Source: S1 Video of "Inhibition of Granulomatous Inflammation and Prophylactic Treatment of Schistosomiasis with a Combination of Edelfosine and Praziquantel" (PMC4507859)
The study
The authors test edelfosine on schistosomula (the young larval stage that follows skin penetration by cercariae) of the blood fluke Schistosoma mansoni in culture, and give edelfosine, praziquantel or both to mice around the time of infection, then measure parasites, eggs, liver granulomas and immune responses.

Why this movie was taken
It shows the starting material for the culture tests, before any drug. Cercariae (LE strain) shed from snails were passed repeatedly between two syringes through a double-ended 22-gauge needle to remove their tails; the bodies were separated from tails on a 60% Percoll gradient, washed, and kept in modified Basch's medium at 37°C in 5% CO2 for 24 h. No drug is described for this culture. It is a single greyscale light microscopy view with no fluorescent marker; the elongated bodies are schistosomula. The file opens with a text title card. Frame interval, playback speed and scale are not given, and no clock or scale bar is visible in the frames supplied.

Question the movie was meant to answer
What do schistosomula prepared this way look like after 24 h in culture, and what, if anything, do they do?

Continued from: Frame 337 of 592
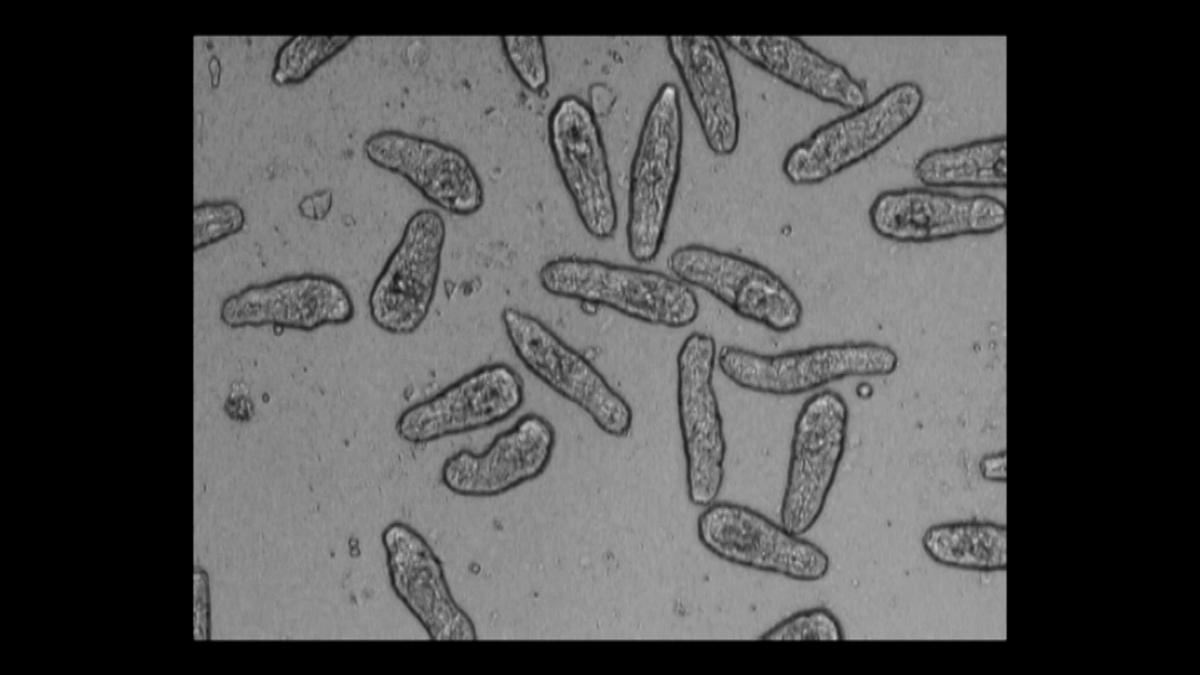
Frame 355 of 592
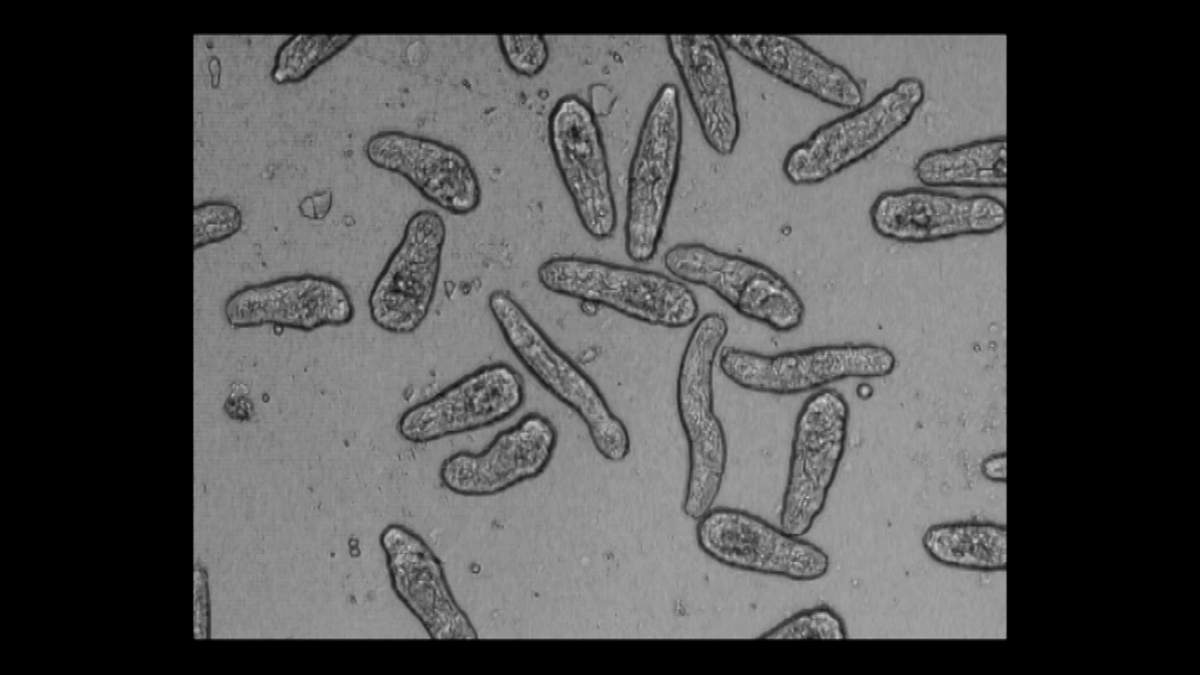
Both central schistosomula stretch again after shortening, so their lengthening is a repeatable movement. The slender larva goes first, gaining about a quarter in length, and its dark interior turns finer and streaked lengthwise. Its lower end tapers, then rounds into a knob behind a narrow neck. Local circular muscle probably tightens at the neck and pushes contents into the tip, probably the head capsule, while the rest of the body stays stretched.

The long larva shortens slightly at first, then extends by almost a third into a shallow S. Circular squeezing probably drives the stretch, while longitudinal muscle on opposite flanks bends each half, though crowding by neighbours may add to the curve. It starts one picture after the slender larva, so this time the pair is close but not simultaneous, and neither chance nor a shared trigger is excluded.

The arched larva pinches in a waist and extends its upper end slightly. Its internal arc persists, which a lasting fold of body wall or an organ such as the ventral sucker could equally explain. A worm at the top edge blunts its taper and retracts; most others barely change.

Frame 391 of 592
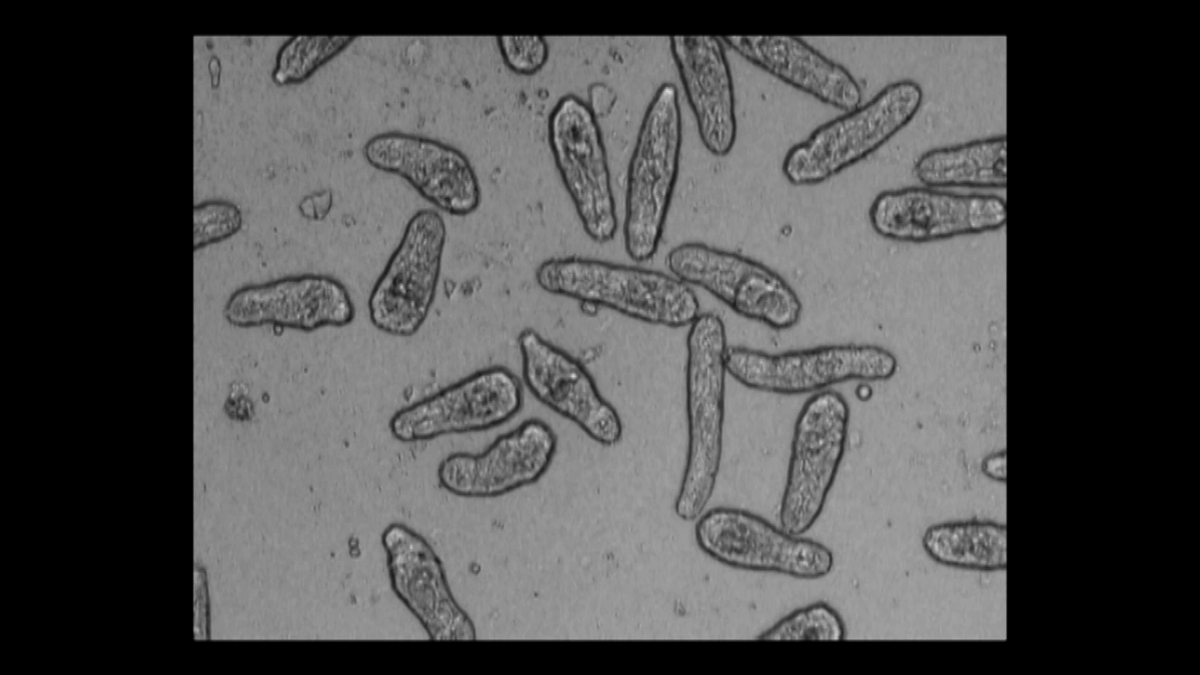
The slender central larva swings from full stretch to its strongest shortening yet. It stays long at first while its neck widens, then its middle thickens around a bright, creased spot. It finally loses about a third of its length, drawing both ends toward a broad, dark middle. Longitudinal muscle probably contracted mid-body and gathered the contents there, while circular muscle kept the tips narrow. The bright-and-dark mark lies where a similar one lay when this worm was short at the start, so it could be a fixed organ such as the ventral sucker or gut, brought into view by shortening, as readily as freshly buckled wall; re-extension would again test for damage. An arc now sets off the lower tip, as the rear edge of the head capsule would.

The long larva straightens its S-bend but stays stretched, so circular muscle can probably hold it thin while longitudinal tension evens out between its flanks. It does so among the same close neighbours, so crowding alone is a weak explanation for the earlier curve. The arched larva widens its waist and keeps its rounded internal outline, which still fits a fold or an organ. A top-edge worm extends, then retracts; most others barely change.

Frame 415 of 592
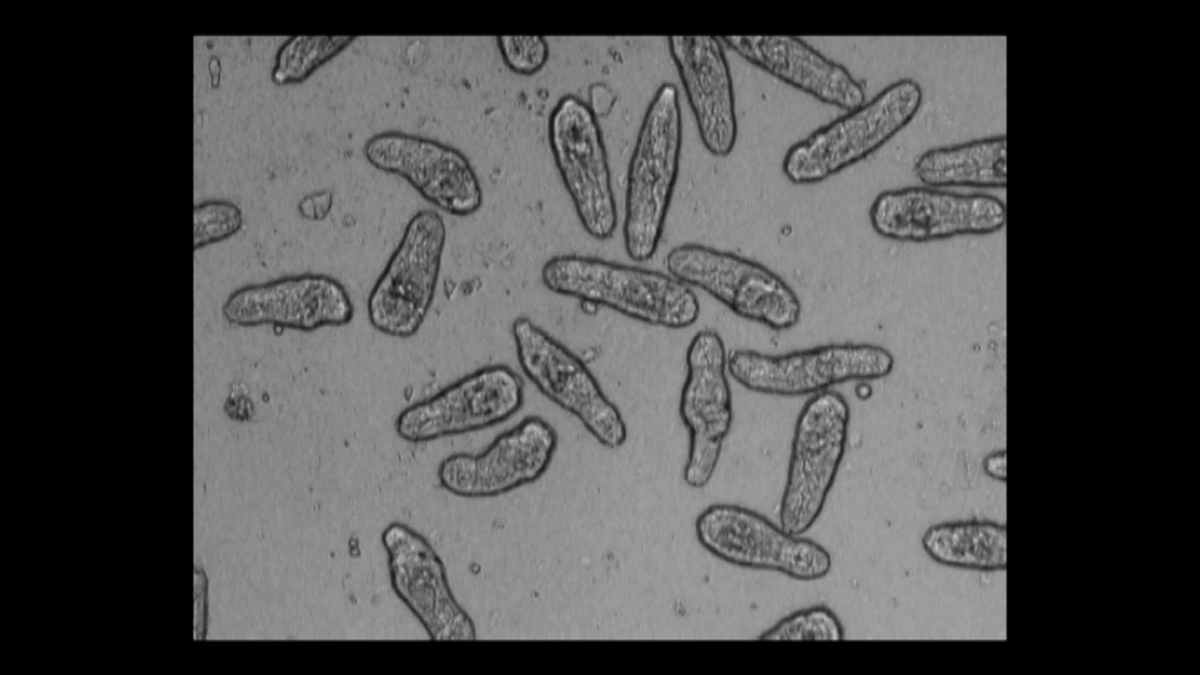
The long larva shortens strongly again, so this contraction recurs in the same worm with the same order. It first thickens just behind its upper end, below a shallow neck, while its lower half stays slender. It then loses about a quarter of its length, and its middle swells and wrinkles between two narrow ends, with the deepest crease on the same flank as before. Longitudinal muscle probably began shortening the upper half before the contraction spread, gathering contents mid-body, while circular muscle kept the ends thin. The crease's return to one flank suggests a preferred fold line or a structure there, such as the ventral sucker. Both ends draw inward, the lower one farther, so neither looks firmly anchored and the body gains little ground.

The slender larva does the reverse: its upper tip broadens into the body, then pushes out again as the worm lengthens by roughly a tenth and narrows. Its bright mark shrinks but keeps its place in a still dark middle, so fold and organ both remain possible and re-extension is incomplete.

The arched larva keeps its rounded internal outline, and most others barely change.

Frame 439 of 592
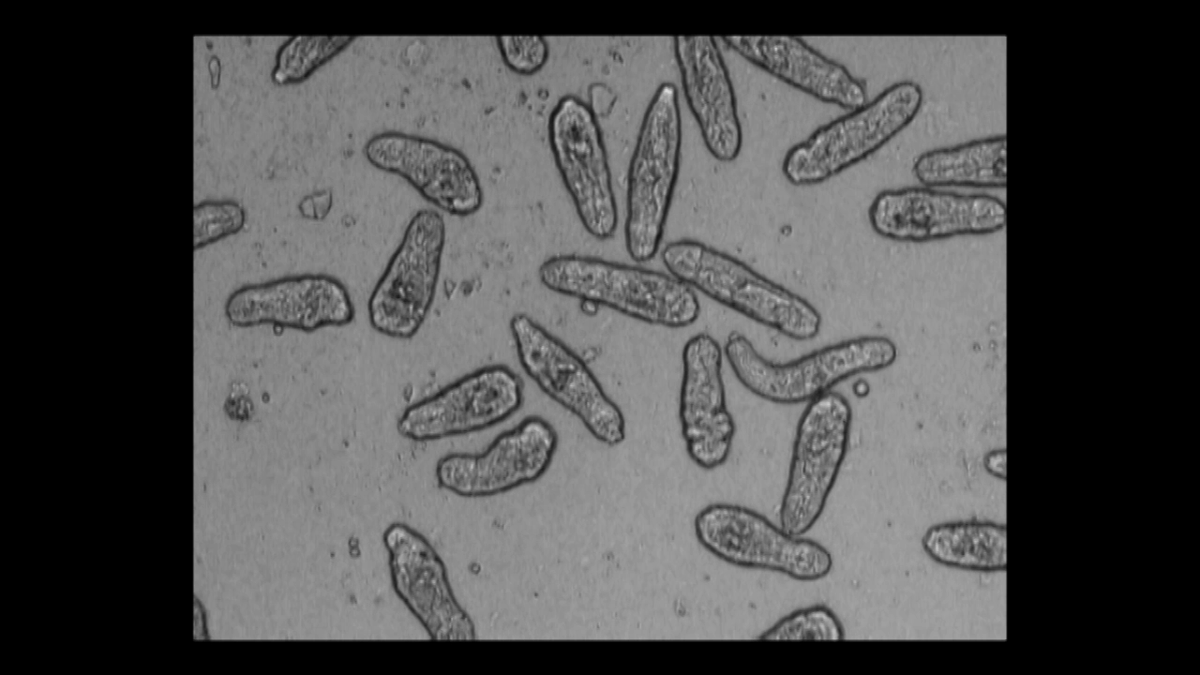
The arched larva unfolds: its upper end pushes out first while the rounded internal outline persists, then the whole body straightens, narrows and gains about a fifth in length. Circular muscle probably squeezed it along its length as longitudinal muscle on the concave side relaxed. The outline fades to faint lengthwise streaks, as a fold of body wall pulled flat would, though stretching could also displace or flatten an organ. A transverse line near its upper end persists through the stretch and probably marks the rear edge of the head capsule, as in the spindle-shaped worm.

The long larva draws its narrow lower end into the body and shortens by another fifth, and the bulge and wrinkles move to about three-quarters of the way down, repeating its earlier sequence. It then re-extends slightly but stays creased. The hooked larva first bends and thickens, then lengthens while still curved and tapers one end, so one-sided longitudinal tension and circular squeezing can probably act together. Most others barely change.

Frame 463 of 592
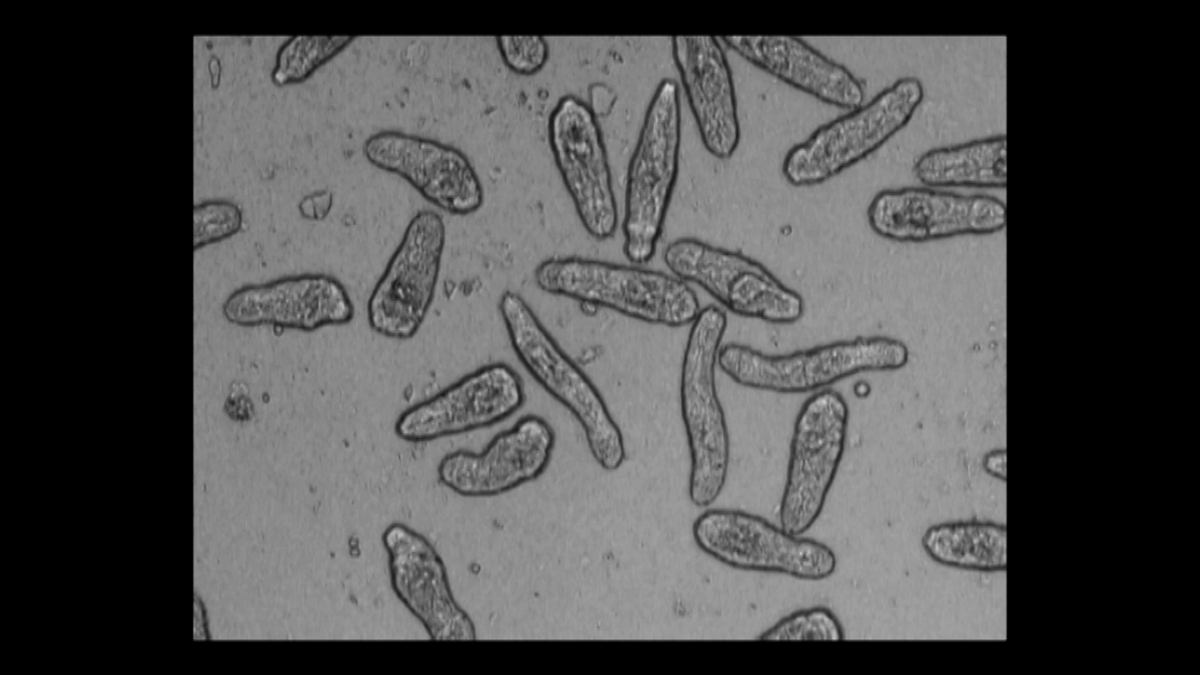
The long larva makes its largest extension yet, so its wrinkled state was fully reversible. Its wrinkles smooth out and its upper end tapers with almost no gain in length; then the whole body narrows and becomes about half as long again. Circular muscle probably unfolded the slack wall before driving contents lengthwise. Both ends push outward, so this is again stretching more than travel.

The slender larva lengthens by almost a third, losing its bright mark and most of its dark middle, which argues against lasting damage. Its main stretch falls between the same two pictures as the long larva's, the third such coincidence, so a shared trigger such as vibration or moving fluid deserves more weight than before, though two worms cannot settle it.

The previously arched larva goes the other way. Its internal outline returns, first drawn-out and then compact, as the worm shortens by roughly an eighth. The outline meets a notch in the margin, so body wall folding over itself now fits best, though a ventral sucker seen side-on is not excluded. The hooked larva opens its bend, and the spindle-shaped worm near the top pinches a knob at its lower end. Most others barely change.

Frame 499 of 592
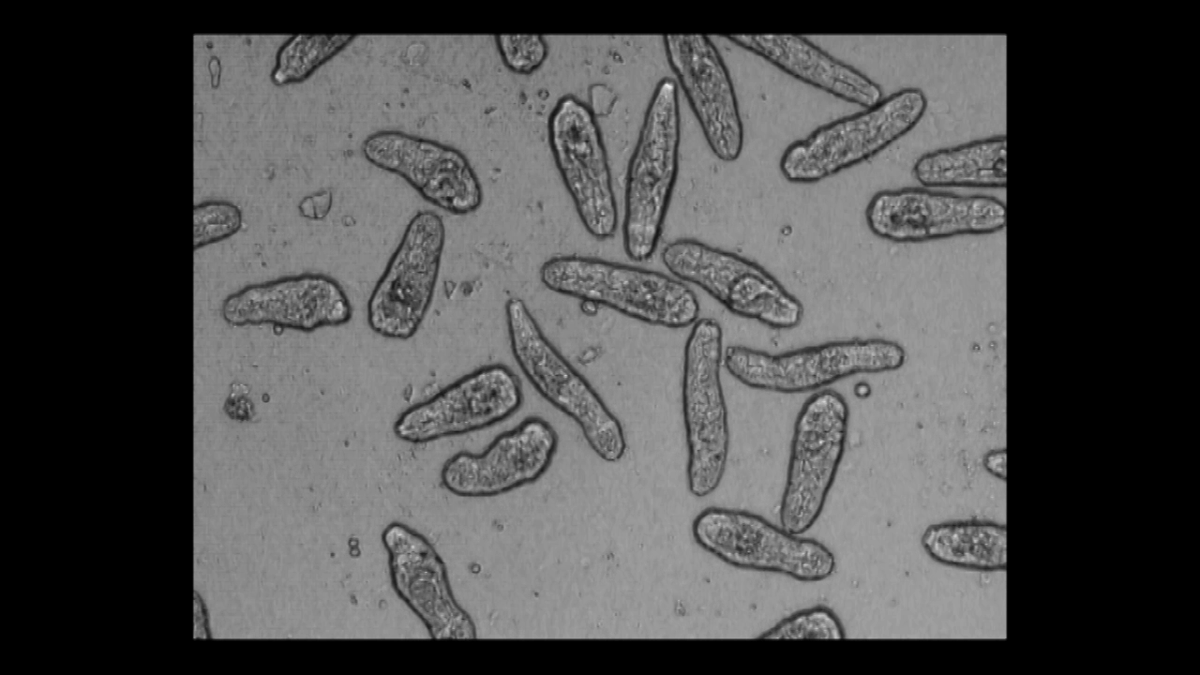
The two central schistosomula begin to shorten again straight after their big stretch, so neither stays long at full extension. The long larva loses about an eighth of its length, straightens its shallow S and thickens slightly. Its upper end goes from a taper to a blunt, faintly indented tip, perhaps because muscle pulls the head or tail tip inward. The flank stays smooth, without the wrinkles of its strongest contractions, so longitudinal muscle has probably taken up only part of the stretch.

The slender larva shortens less and reshapes more. Its lower end swells behind a narrow neck, while its upper end sharpens and its middle thickens. Local circular squeezing at the tip probably pushes contents back as longitudinal muscle shortens the body.

The spindle-shaped worm smooths away its knob, another reversible constriction, and late in the interval a top-edge worm lengthens and thins. The arched larva keeps its compact internal outline without moving much, so fold and sucker both remain possible. Most others barely change.

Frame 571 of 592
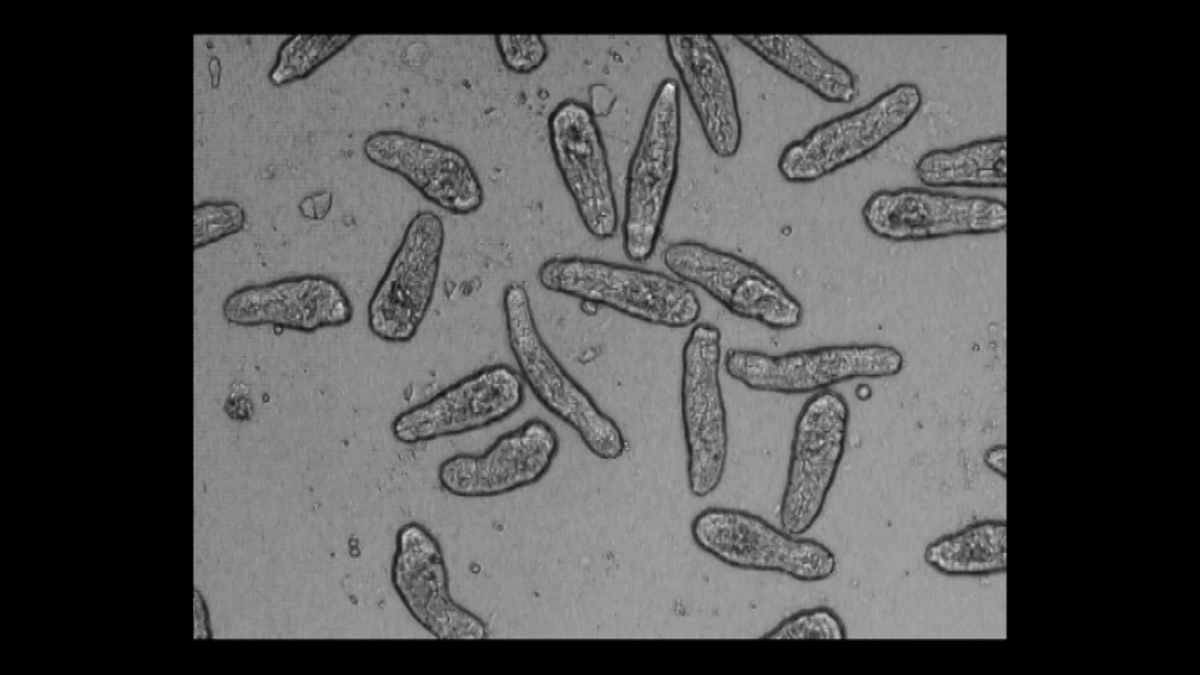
The slender larva turns its partial shortening back into extension, building the stretch one end at a time. It first draws in slightly, its lower tip blunt and faintly indented. That end then pushes out as a narrow taper while the body bends into an S, and next it rounds up again as the upper end fills into a longer, even tube. From its shortest point the worm gains about a tenth in length and its dark interior becomes finer. Circular squeezing has probably shifted contents between the ends, with uneven longitudinal tension leaving the final curve. Its flank comes up against the stout larva beside it, which does not respond.

The long larva hardly changes length, so it does not follow its neighbour; its upper end stays blunt and squared. The spindle-shaped worm pinches its lower knob again, then partly smooths it. A top-edge worm retracts and thickens, and the larva at the lower edge rounds its narrow tip and bends. The untreated worms thus remain intact and active, though many still barely move.

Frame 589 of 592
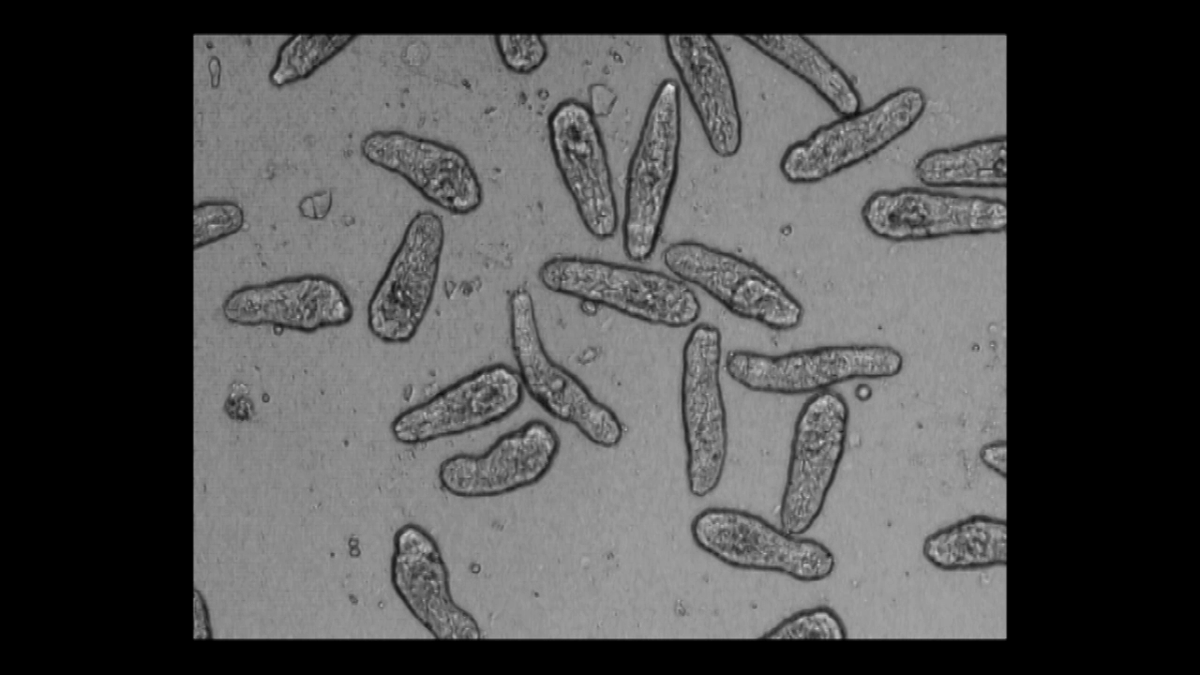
The slender larva starts another shortening, with its two halves doing different things. It loses roughly a tenth of its length and its lower half swells and creases while its upper half stays a narrow tube, so longitudinal muscle probably gathered contents below the middle while circular muscle held the other end thin. It also bends more sharply where it meets the stout neighbour, which may act as a passive pivot. A small, round bright spot reappears mid-body, as in its earlier strong shortening; this recurrence leans toward a fixed organ such as the ventral sucker, though a fold could re-form there.

One top-edge worm thins and extends until its tip meets the larva below, which shifts slightly without obvious bending, perhaps from a push. A larva at the right edge blunts its pointed tip. The long larva and most others barely change.

After 24 h without drug, these bodies look intact and several contract reversibly, with little travel. This supports viability, but does not show that tegument remodelling is complete.

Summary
Schistosomula move with circular and longitudinal muscle acting on soft contents of nearly constant volume. Circular squeezing probably lengthens and thins the body, longitudinal contraction shortens it, and one-sided contraction bends it. By frame 103 some 27 tailless larvae are wholly or partly in view with mostly smooth margins, and by frame 127 several are reshaping. One larva is sharply hooked at frame 163 and nearly straight by frame 187. The long central larva shortens and wrinkles by frame 187, recovers by frame 235, and shortens again by frame 439 to about two-thirds of its frame 163 length. By frame 463 it has re-extended and smoothed. The slender larva beside it shortens strongly by frame 391, re-extends by frame 463, and starts another shortening by frame 589. Most worms act out of step, as expected if each nervous system drives its own body, but these two stretch between the same pictures three times. Many larvae barely change, and few travel. Each picture is held for twelve frames, so only 41 moments of unknown spacing are shown and true speeds are hidden.

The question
The movie answers this partly. At 24 h the bodies look whole, with continuous margins and finely granular interiors (frames 103 to 589), unlike the dark heat-killed and blebbed treated larvae in the paper's second movie, and several stretch, shorten, bend and pinch in place. Frames 163 to 187 show the hook opening, and frames 187 to 235 and 439 to 463 the long larva's wrinkled contraction reversing, so these changes are not lasting damage. This supports muscle and nerve function and suitability as a motile starting culture. It does not give a viability count, because many larvae barely move and stillness is not death. It cannot show contraction rate, body size, the new double membrane or whether other wells looked alike. With no treated culture in it, this movie alone says nothing about edelfosine.

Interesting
1. Activity is very uneven: a few larvae cycle repeatedly, varying in length by a third or more, while at least three intact-looking neighbours vary by only about 2%. This could reflect resting periods, different stages of transformation or hidden shear injury. I am confident of the difference, not the cause. Tracking individuals for hours with a membrane-integrity dye would separate these.

2. The interior darkens when a worm shortens and clears when it stretches. This is strongest in the slender larva (frames 127 to 139, 223 to 235, 391 to 463), which also turns coarser, and is present in all four larvae measured. A thicker body blocks more light and its contents are packed closer. Single-image scoring of darkness or granularity could therefore mistake contraction for damage. Measuring length and darkness together in many larvae, before and after reversible muscle relaxation, would test it.

3. The long larva's contraction runs along its body the same way twice (frames 163 to 223, 391 to 439): it thickens behind the upper end, bulges mid-body, then bulges about three-quarters of the way down as the lower end is drawn in. A transverse line near the upper end suggests this is the head, so the wave probably runs from head to tail, as might help a worm push through tissue. Two cycles in one worm make this tentative. Timed, faster imaging of many larvae, with head ends identified and neurotransmitter signalling blocked, would test whether the sequence is regular and nerve-driven.

